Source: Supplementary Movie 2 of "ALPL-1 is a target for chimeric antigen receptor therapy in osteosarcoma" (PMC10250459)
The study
The authors build two chimeric antigen receptors (CARs), OSCAR-1 and OSCAR-3, from the antibodies TP-1 and TP-3, raised against human osteosarcoma cells. They put them into primary human T cells and test how these respond to osteosarcoma cells.

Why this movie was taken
It is one of three matching live calcium recordings: mock T cells (Movie 1), OSCAR-1 T cells (this one, by caption and file order) and OSCAR-3 T cells (Movie 3). T cells loaded with the calcium dye Fura-2 AM were added to a layer of OSA cells (human osteosarcoma line) seeded the day before. Colour codes T cell calcium from blue (low) to red (high), from the 350/380 nm excitation ratio. The paper does not explain the grey signal. Single panel; one image every 20 s for a stated 80 cycles (the file has 83 frames). No clock is visible; the stated 50 µm scale bar is not evident in the frames seen.

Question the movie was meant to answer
Does calcium in OSCAR-1 T cells change when they meet OSA cells, and if so in how many cells, how strongly and for how long?

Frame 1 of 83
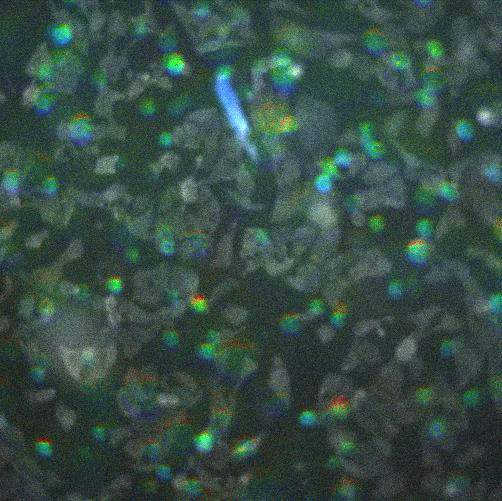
OSCAR-1 T cells have just been put on a layer of osteosarcoma cells, and most have not yet raised their calcium strongly. They are the small, round, scattered cells carrying Fura-2; the broad, irregular shapes beneath them in the unexplained grey signal are probably the OSA cells.

The CAR is designed to bind its antigen on the tumour surface directly, without MHC. From other work, CAR clustering leads Lck and ZAP-70 to activate PLCγ1; IP3 then empties the ER calcium store, STIM1 opens Orai1 channels, and the sustained influx drives NFAT and helps trigger release of cytotoxic granules. Fura-2 reports this as a rising 350/380 ratio, so the recording asks which T cells respond, how strongly and for how long.

Now most T cells read low to intermediate. Their round outlines suggest they have recently settled and not yet spread on a target, though overlap with a tumour cell in this view does not prove contact. High readings mostly form thin rims on one side of a cell, often with low readings opposite, which fits a cell shift or misalignment between the two excitation images better than local calcium entry. A few cells may already be signalling, but one frame cannot show a rise.

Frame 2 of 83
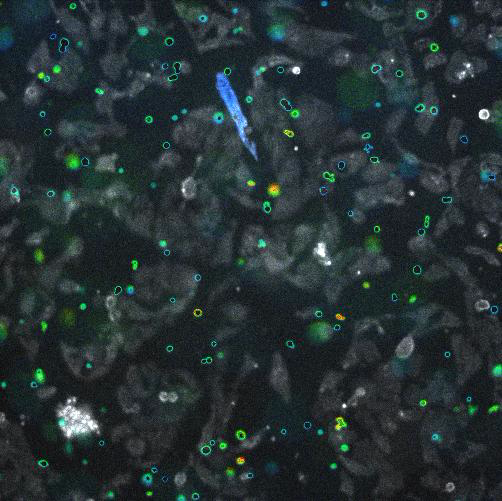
Most OSCAR-1 T cells still hold low to intermediate calcium, so 20 s has brought no general response. Sharper focus now separates real readings from the edge effect noted earlier: several T cells whose high reading was only a rim are now low or intermediate all round. A few, including one isolated cell and some near tumour cells, read moderately high here as they did before. They may already be signalling, or they may have been loaded or damaged differently; two frames cannot decide.

Many T cells appear as thin rings with dark centres. This is more likely a display or focal-plane effect than calcium confined to the membrane.

The OSA layer keeps its arrangement, while many small T cells come into view between the rings, probably a mix of newly settling cells and refocusing. The bright granular clump is probably dead-cell debris; its sudden appearance beside intact tumour cells is not evidence of killing.

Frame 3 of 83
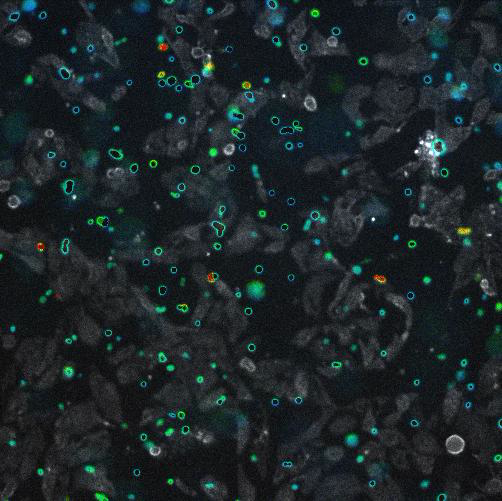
OSCAR-1 T cells again show mostly low to intermediate calcium, with only a handful high among well over a hundred. But these are almost certainly different cells. The OSA layer has a wholly different arrangement, and adherent tumour cells cannot reorganise like that in 20 s, so the field has probably moved. No T cell can be followed across this step, and the high cells here are not newly activated ones. The moderately high cells noted earlier can no longer be tested for a sustained rise.

As a second sample, this field suggests that strong signalling is still confined to a minority. Some high cells overlie or border tumour cells, while at least one sits in a gap with no OSA cell visible beneath it, so a high reading does not map simply onto contact. Spontaneous calcium spikes, residual activation from culture or damaged cells could explain some of them. Several T cells also touch one another, another possible source of signalling.

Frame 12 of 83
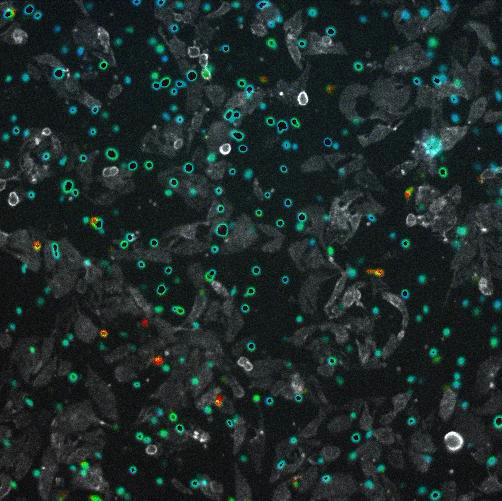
Individual OSCAR-1 T cells now switch calcium on and off at different times, while most stay low to intermediate. The field holds steady, so cells can be followed over these three minutes. Late in the interval, about four T cells over the crowded OSA cells go high within roughly a minute of one another, and another beside a tumour cell clump joins them. At least three of these climb from intermediate to high in about 20 to 40 s, which fits store release followed by Orai1 influx. The staggered onsets suggest each cell responds to its own encounter, probably CAR binding, though spontaneous spikes remain possible.

Duration also varies. Two T cells high at the start are still high, as sustained influx would predict, although one has eased slightly. Several others have fallen back, one over about a minute and a half, suggesting brief or lost engagement.

More T cells have settled into focus without signalling strongly, so arrival alone is not enough.

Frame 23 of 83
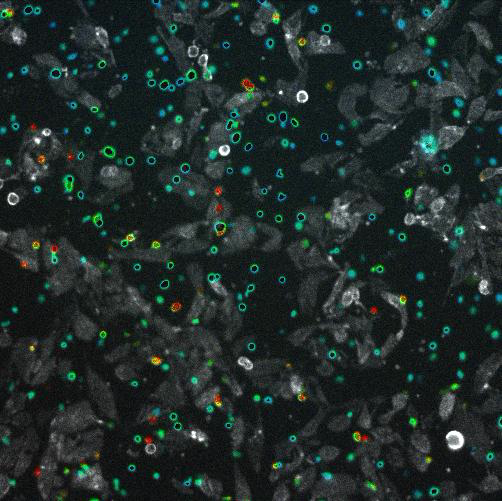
OSCAR-1 T cells are being recruited into calcium signalling one by one. Over about 3 min 40 s, the high cells rise from fewer than ten to roughly two dozen, though most T cells remain low to intermediate. One T cell over an OSA cell climbs from low through intermediate to high within about 80 s and stays high for over two minutes; its neighbour follows about a minute later. Such plateaus fit sustained Orai1 influx during continued CAR engagement.

Other responses differ. One cell peaks, then settles at an intermediate level, as expected when store release gives way to weaker influx; another spikes and falls back within about a minute.

In one touching pair over a tumour cell, only one T cell fires and its partner stays low, which weakens simple T cell-to-T cell spread. A cluster in a gap stays quiet, favouring tumour contact as the trigger, but a few high cells also lie in gaps. The OSA layer shows no clear damage yet.

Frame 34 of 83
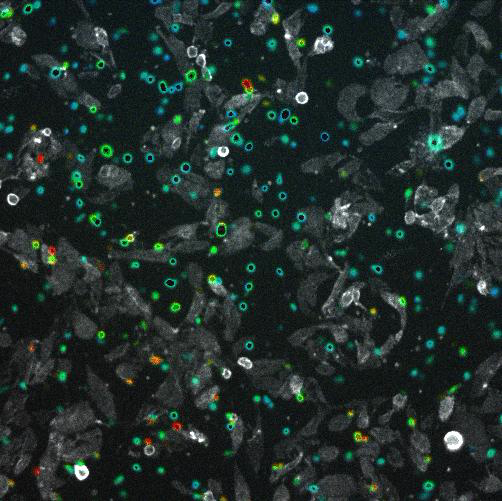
OSCAR-1 T cells are still being recruited, but others are easing off, so over these 3 min 40 s the number of high cells stops growing and holds at a little over twenty, about a tenth of those visible. A T cell at the edge of an OSA cell goes from intermediate to high within about 40 s, then starts to fall by the end. Another, over the crowded OSA cells, stays high throughout, while an early responder in a gap drops to intermediate after rising and falling several times. Such declines fit store refilling, Orai1 inactivation or lost contact.

In what appears to be the touching pair noted earlier, the quiet partner now fires, peaks and eases while its neighbour stays high. Delayed spread between T cells is therefore possible, as is separate CAR engagement.

In the second half of the interval at least four grey-signal cells, probably OSA, contract into compact, bright bodies. The largest has T cells of low to high calcium pressed against it and pulls in over about a minute; two others also have T cells touching. This could be early killing, but detachment or mitotic rounding would look similar, and most of the layer is unchanged.

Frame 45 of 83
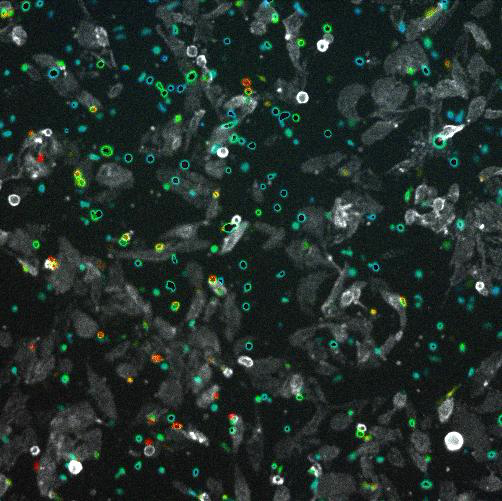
OSA cells engaged by OSCAR-1 T cells are now collapsing, about eight within these 3 min 40 s, the strongest sign so far of killing. The tumour cell that carried one of the early responders draws up into a compact bright body within about a minute. That T cell had held high calcium for about three minutes, and its signal faded some four minutes before the collapse; the second responder, at the tumour cell's tip, is still moderately high. Right beside this body, a broad OSA cell touched by an intermediate-calcium T cell then shrinks into a narrow, bright spindle, mostly within about 80 s. At nearly the same time, another OSA cell beside a low-to-intermediate T cell brightens and contracts, and grey rounded bodies appear beside at least two groups of T cells with high readings. This is too abrupt, and partly the wrong shape, for mitotic rounding. It fits perforin and granzyme attack with a lag of minutes, which would explain why the adjacent T cells are not all high, but without a death marker, detachment remains possible.

T cell recruitment still roughly balances decline. One cell of a touching pair climbs to high over about 40 to 80 s, then eases, while the T cell in the gap peaks and falls repeatedly, suggesting calcium oscillation rather than a finished response.

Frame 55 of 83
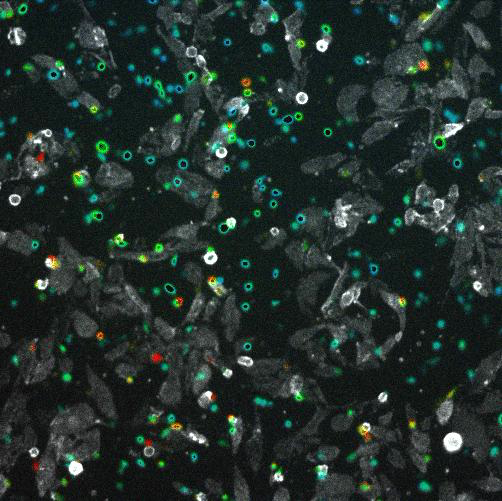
OSCAR-1 T cells keep signalling as more OSA cells lose their hold on the dish over these 3 min 20 s. The OSA cell that had narrowed to a spindle thins further, then within about 20 s snaps into a bright ball next to an intermediate-calcium T cell, as expected when its last adhesions release under cortical tension. Another elongated OSA cell with a T cell on it contracts abruptly in a similar way, and a third rounds up beside a T cell that stays high. This repetition near T cells fits perforin-granzyme attack, but at least one isolated OSA cell also condenses without an obvious T cell partner, so death from other causes or simple detachment remains possible.

T cell calcium still varies. One T cell on a long OSA cell spikes for roughly a minute and returns to intermediate. Another signal over a large OSA cell stays high for over a minute and a half, and some earlier responders persist. Most T cells remain low to intermediate, so recruitment still about matches decline.

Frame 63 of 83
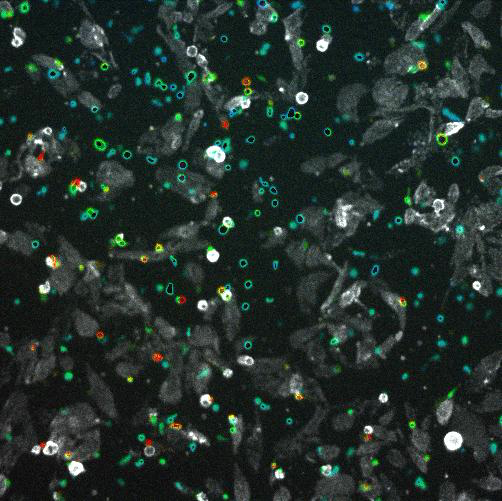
OSCAR-1 T cells keep firing while about eight OSA cells collapse within 2 min 40 s, at least three of them close to a high-calcium T cell. One of these T cells has held near-maximal calcium for about 15 minutes before the OSA cell beside it rolls into a bright compact body within 40 s, and it stays high afterwards. In another case, a T cell at one end of an OSA cell climbs from moderately to fully high calcium and holds it for about a minute; the target brightens, then within about 20 s pulls away into a compact mass, leaving the T cell behind. That order fits calcium-triggered granule release preceding loss of adhesion, but the very different delays suggest that damage has to build up, and the low-calcium T cells also on the second target could have contributed.

Elsewhere a T cell beside a newly rounded OSA cell sits at intermediate calcium, then fires again. Renewed contact or intrinsic oscillation could explain this.

On one long OSA cell, one T cell peaks within about 40 s and eases slightly, while its neighbour climbs over more than a minute, so responses differ even on a shared target. Several earlier responders persist, but most T cells stay low to intermediate.

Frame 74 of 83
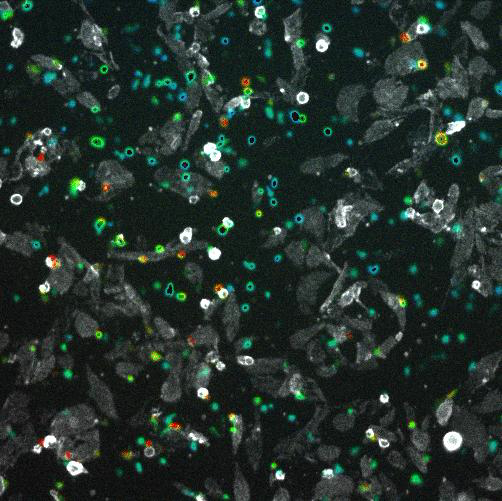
OSCAR-1 T cell calcium is still turning over while more OSA cells lose adhesion during these 3 min 40 s. The clearest target, an elongated OSA cell, contracts into bright bodies within about 40 s and then rounds into one mass. The nearest T cells are mostly intermediate and sit on the long OSA cell alongside, which keeps its shape despite minutes of signalling. High calcium therefore does not predict which target fails next; delayed damage from earlier hits is possible, as is detachment. Another OSA cell carrying intermediate T cells collapses even faster, and a high T cell then appears beside it.

One T cell on a broad OSA cell rises to high within 40 s and holds for about three minutes, fitting sustained Orai1 influx, yet its target stays spread. Beside an already rounded body, another falls from high to intermediate in about 80 s. The T cell in the gap dips, fires again and eases, supporting oscillation. A low T cell on the long OSA cell becomes high in about 80 s, so recruitment continues as other responders decline.

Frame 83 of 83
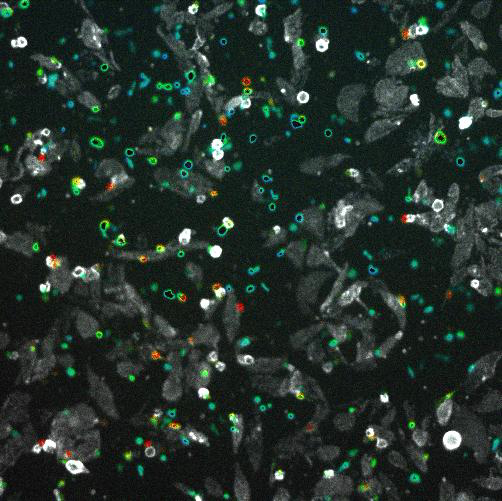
OSCAR-1 T cells are still signalling as the recording ends, about 27 minutes in, and one long-engaged target begins to yield. The T cell on the broad OSA cell that had held out stays high throughout these three minutes, more than six minutes since it fired; only in the last 20 to 40 s does the OSA cell fold and brighten right beside it, so delayed or accumulated damage fits. Two stretched OSA cells elsewhere condense within about a minute. The T cell sitting on one of them reads low throughout, and the other has no T cell clearly on it, so a target can still fail without a calcium signal in view.

On the long OSA cell, one T cell falls from high to low in about 100 s, while its neighbour dips and fires again; their target still holds. Two more T cells on OSA cells go from low to high within a minute.

Overall, a changing minority responds, from brief spikes and oscillations to plateaus that in a few cells have lasted more than 20 minutes. How much of this depends on the CAR is a question for the mock recording.

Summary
OSCAR-1 T cells settle on OSA cells. Their CAR is designed to bind tumour antigen and start signalling that, from other work, empties calcium stores, opens Orai1 and promotes granule release. The first two frames show a different field, so times count from the file's start and are approximate.

At 3 min 40 s (frame 12), most T cells are low to intermediate, with a few firing asynchronously. High cells reach a little over twenty by 7 min 20 s (frame 23). Recruitment and decline then balance until 27 min 20 s (frame 83), through spikes, oscillations and plateaus.

OSA cells begin contracting at about 10 min (frames 29–34), and collapses then continue at roughly two per minute, about forty in all. The mock recording shows one comparable collapse and OSCAR-3 about twenty. Cytotoxic killing is therefore probable, though no death marker is present.

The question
Largely answered, with one field per condition and the same colour scale assumed. Fewer than ten OSCAR-1 T cells are at least moderately high early, and about 21 of 200 later, roughly 11% at once (frames 23–83). The mock field stays near 1–2%, and OSCAR-3 near 5–10%, so most of the response depends on the CAR. About a fifth of tracked OSCAR-1 cells become high at some time; broken tracks make this rough. They usually climb from low or intermediate to near the top of the display scale within 40–80 s; without calibration, that gives no concentration. Elevations last about three minutes at the median, from under a minute to over 20 minutes in a few cells. Some high cells lie in gaps, and many first contacts were not seen.

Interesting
1. Calcium and target collapse are linked, but loosely. A high T cell lay within about two to three T cell diameters of 58% of 38 collapses in the preceding nine minutes, against 34% for random tumour points. Some targets fail beside low T cells, and one fails only after 15 minutes beside a high one. Accumulated sublethal hits, known for CTL on solid-tumour cells (PMC8410835), could explain this. Combine a degranulation reporter and death dye with calcium imaging, with and without perforin inhibition.

2. A T cell in a gap fires at least nine times, about every two minutes (frames 14–68). No tumour signal is visible around it. It could be oscillating intrinsically, touching an unseen process or responding to shed antigen. CAR T cells on colorectal tumour layers with little accessible antigen also oscillate (PMC12955994). The rhythm is clear; the cause is open. Test with antigen-knockout targets and T cells alone.

3. High-calcium T cells hardly move. Over 100 s they shift about a third as far as low ones, and fewer are elongated (about 10% against 22% late). Mock T cells elongate more still and roam further. Calcium entry through Orai1 makes human T cells pause (PMC5747518), so signalling probably holds responders on targets, though firm adhesion could come first. Block Orai1 and track speed.

